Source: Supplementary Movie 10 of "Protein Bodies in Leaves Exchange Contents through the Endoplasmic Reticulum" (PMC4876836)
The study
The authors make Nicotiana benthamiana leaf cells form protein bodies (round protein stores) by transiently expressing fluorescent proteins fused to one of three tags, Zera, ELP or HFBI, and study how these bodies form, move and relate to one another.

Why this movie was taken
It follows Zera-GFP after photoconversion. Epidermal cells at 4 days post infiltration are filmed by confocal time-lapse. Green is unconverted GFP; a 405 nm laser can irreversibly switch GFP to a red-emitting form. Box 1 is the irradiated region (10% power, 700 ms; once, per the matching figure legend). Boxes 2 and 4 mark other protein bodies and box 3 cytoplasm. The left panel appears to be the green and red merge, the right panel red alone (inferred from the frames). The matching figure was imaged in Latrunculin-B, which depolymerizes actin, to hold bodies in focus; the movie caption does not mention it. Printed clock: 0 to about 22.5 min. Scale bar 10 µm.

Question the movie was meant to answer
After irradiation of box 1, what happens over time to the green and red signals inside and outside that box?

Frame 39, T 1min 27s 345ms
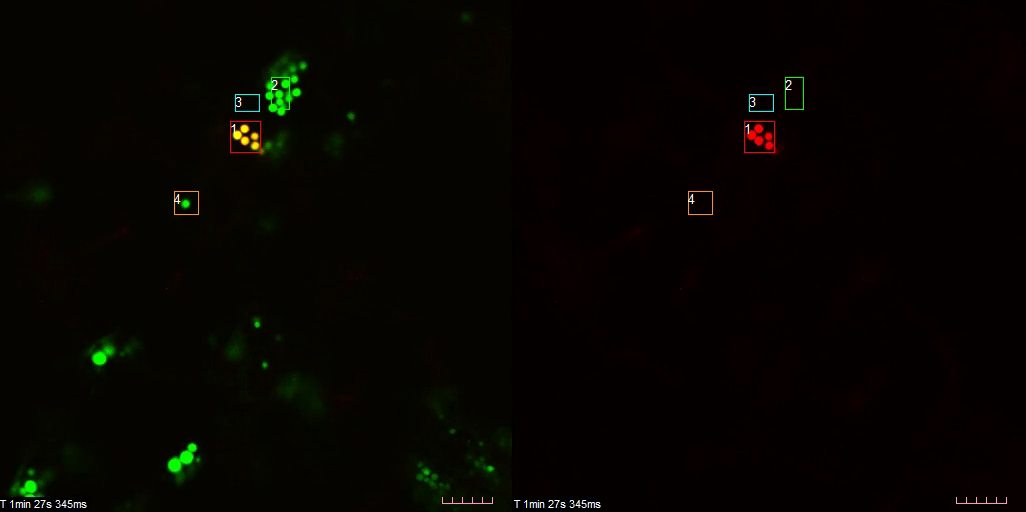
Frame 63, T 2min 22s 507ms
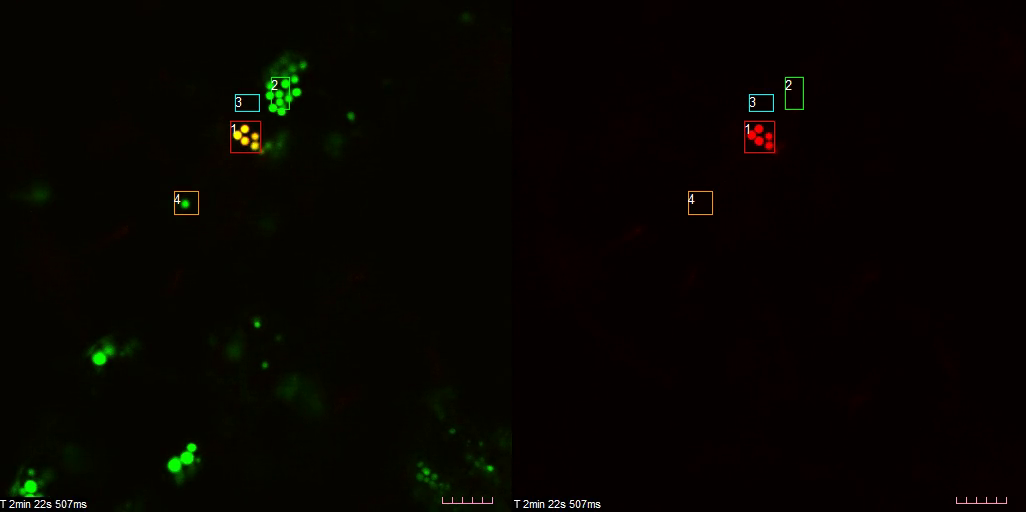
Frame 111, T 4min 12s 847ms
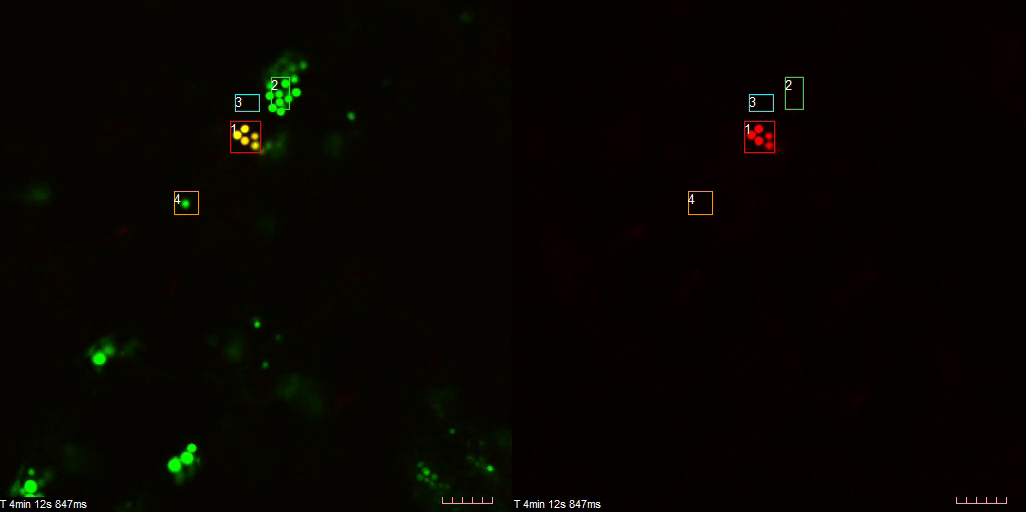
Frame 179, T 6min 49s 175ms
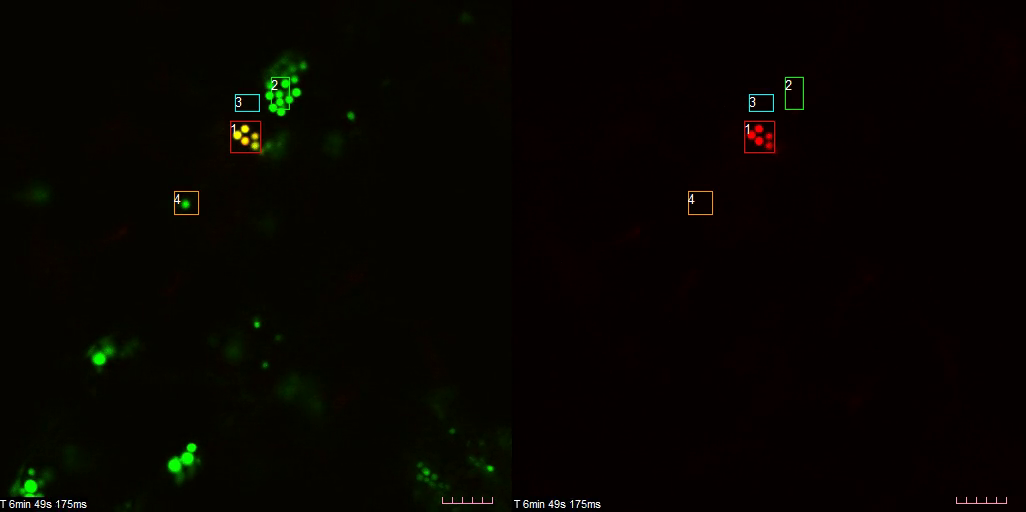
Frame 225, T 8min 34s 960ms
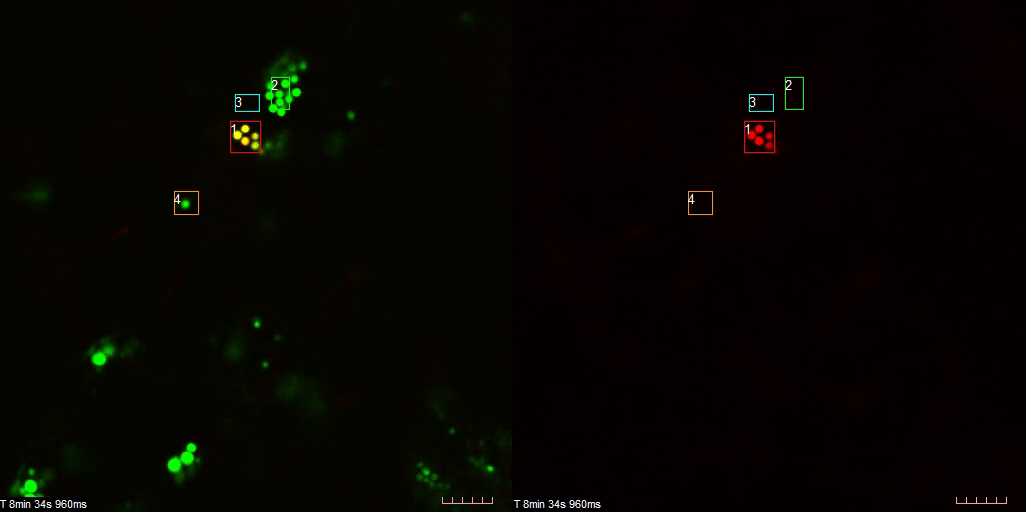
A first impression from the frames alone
Neighbouring Zera-GFP bodies lose the converted mark at very different rates. Frames: after one pulse and the same scanning, the central body stays bright while the lowest small body fades to about half, and the upper and other small body also fade clearly. Unconverted signal does not fall to match after about 4 min. Knowledge: a uniformly scanned fluorophore should bleach at similar fractional rates, and Zera is held by self-assembly and disulfide bonds. Inference: bodies could differ in ER connection, core density or surface-to-volume ratio, so turnover may be a property of each body rather than of the tag. Saturation in the brighter bodies, depth and unequal pulse dose are serious alternatives.

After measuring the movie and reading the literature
One of five marked bodies keeps its red
In one movie, four of five neighbouring Zera-GFP protein bodies turned red by a laser pulse lost roughly half of their red signal in 22 minutes, while the fifth lost about a fifth and then stopped fading, for a reason the movie cannot settle.

The controls that would settle the cause do not exist here: no fully converted field, no second scan interval, no z-stack, no unsaturated data. One test that could be run went against exchange of contents.

Five Zera-GFP protein bodies lie in the irradiated box and all turn red after one pulse. The first reader noticed that they do not fade alike. That holds, but the picture is 1 retentive body among 5, not five separate rates. All begin saturated in red. On mostly unsaturated rim pixels, four bodies end with 0.40-0.56 of early red and the central one with 0.81. After frame 215, when almost no rim pixel is saturated, the central red/green ratio changes by -0.005 per minute against -0.028 to -0.038 in the other four, without overlapping intervals. Simulated clipping, drift and blur cannot make a half-loss look this small. In short sub-windows another body sometimes matches the central one, so the claim rests on the long window. The steep early loss in the lower body is partly focus, because green dips and returns with it, as in distant bodies.

Bleaching at one common rate cannot explain this. Release into the ER was attractive, but replacement by green should be greatest where red loss is greatest. It is not: the upper body lost most late red and also lost green; only 2 of 4 fading bodies gained green; the correlation is +0.37 where exchange predicts a negative one. Nor did any neighbour gain red beyond a small immediate rise. Five bodies and drifting focus make this a weak test, so exchange is not excluded. Loss of red fluorescence at rates set by conditions inside each body is at least as likely, since red GFP forms differ in stability, though purified red GFP was seen for hours. Depth drift of unevenly marked bodies also stays open.

The paper averages the whole box and reports that red mostly remains; its 0.62 matches the movie's 0.64. Figure 8I shows the central body orange among yellow-green neighbours, but the passages read do not comment. Figure 9C draws no variation among bodies. None of 4 other movies can test it, and none of 3 boxed bodies in Figure 7 stands out by eye. Six searches found no single-body comparison.

What is seen is one unusual body in one cell. That turnover is a property of each protein body is untested.

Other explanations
(a) Different exchange of contents with the ER, about 30%. For: green held roughly steady while red fell; lower body gained green; the radial profile of the two right bodies barely changed as they faded; dilution into the ER could hide released red. Against: the green test above, and no red gain in neighbours (cluster part nearest the box 19.1 early, 18.4 late).
(b) Z-drift or rotation of bodies unevenly converted in depth or not mixing inside, about 20%. For: drift differs between bodies (0.5-0.7 px in central, left and upper, 0.2 px or less on the right) and the green reversal at about frame 210 skips the upper body. Against: central red changed only 3% at that reversal while its green changed 7%, and the left and upper bodies shift alike yet fade. No z-stack exists to test it.
(c) Saturation hiding an equal loss, about 5%: excluded for losses near 50% by simulation and the late rim.
(d) Unequal pulse dose, about 5%: central is nearest the box middle and lower nearest a corner; dose alone sets starting red, not the fractional decay. Bleaching at one common fractional rate is rejected by the late red/green slopes.

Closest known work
Nearest: PMC4876836 (source, opened by passages): same experiment, pooled red decline and a visible but undiscussed colour difference in Figure 8I. Left as new: the per-body measurement of 1 retentive body among 5. PMC5425386 (opened by keyword): same authors' commentary; Zera exchange slower than ELP/HFBI, a comparison of tags, not bodies. PMC4493561 (opened by keyword): the photoconversion method; red visible for hours in vitro. PMC7405548 (opened by keyword): several red GFP photoproducts; the 600 nm form less stable at low pH, the 565 nm form rising for tens of minutes, the oxidative form unstable; explains how red could fade without traffic. PMC7301906, PMC3342223, PMC6184761 were seen only as search openings. FRAP of YFP in Zera bodies (Llop-Tous 2010) is known only as cited in the source.

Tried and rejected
Core intensity (saturated); whole-disc sums (clipped early); clipped-disc fit with free radius (unstable); early-window rates as a ranking (mixed with clipping and focus dip); green gain as proof of exchange (fails: correlation +0.37, 2 of 4 bodies); red gained by neighbours (small immediate rise, no growth); shrinking-core test (body about 7 px across, weak); my earlier statement that the true loss exceeds the published trace is withdrawn as untested, since paper and movie box means agree (0.62 and 0.64).

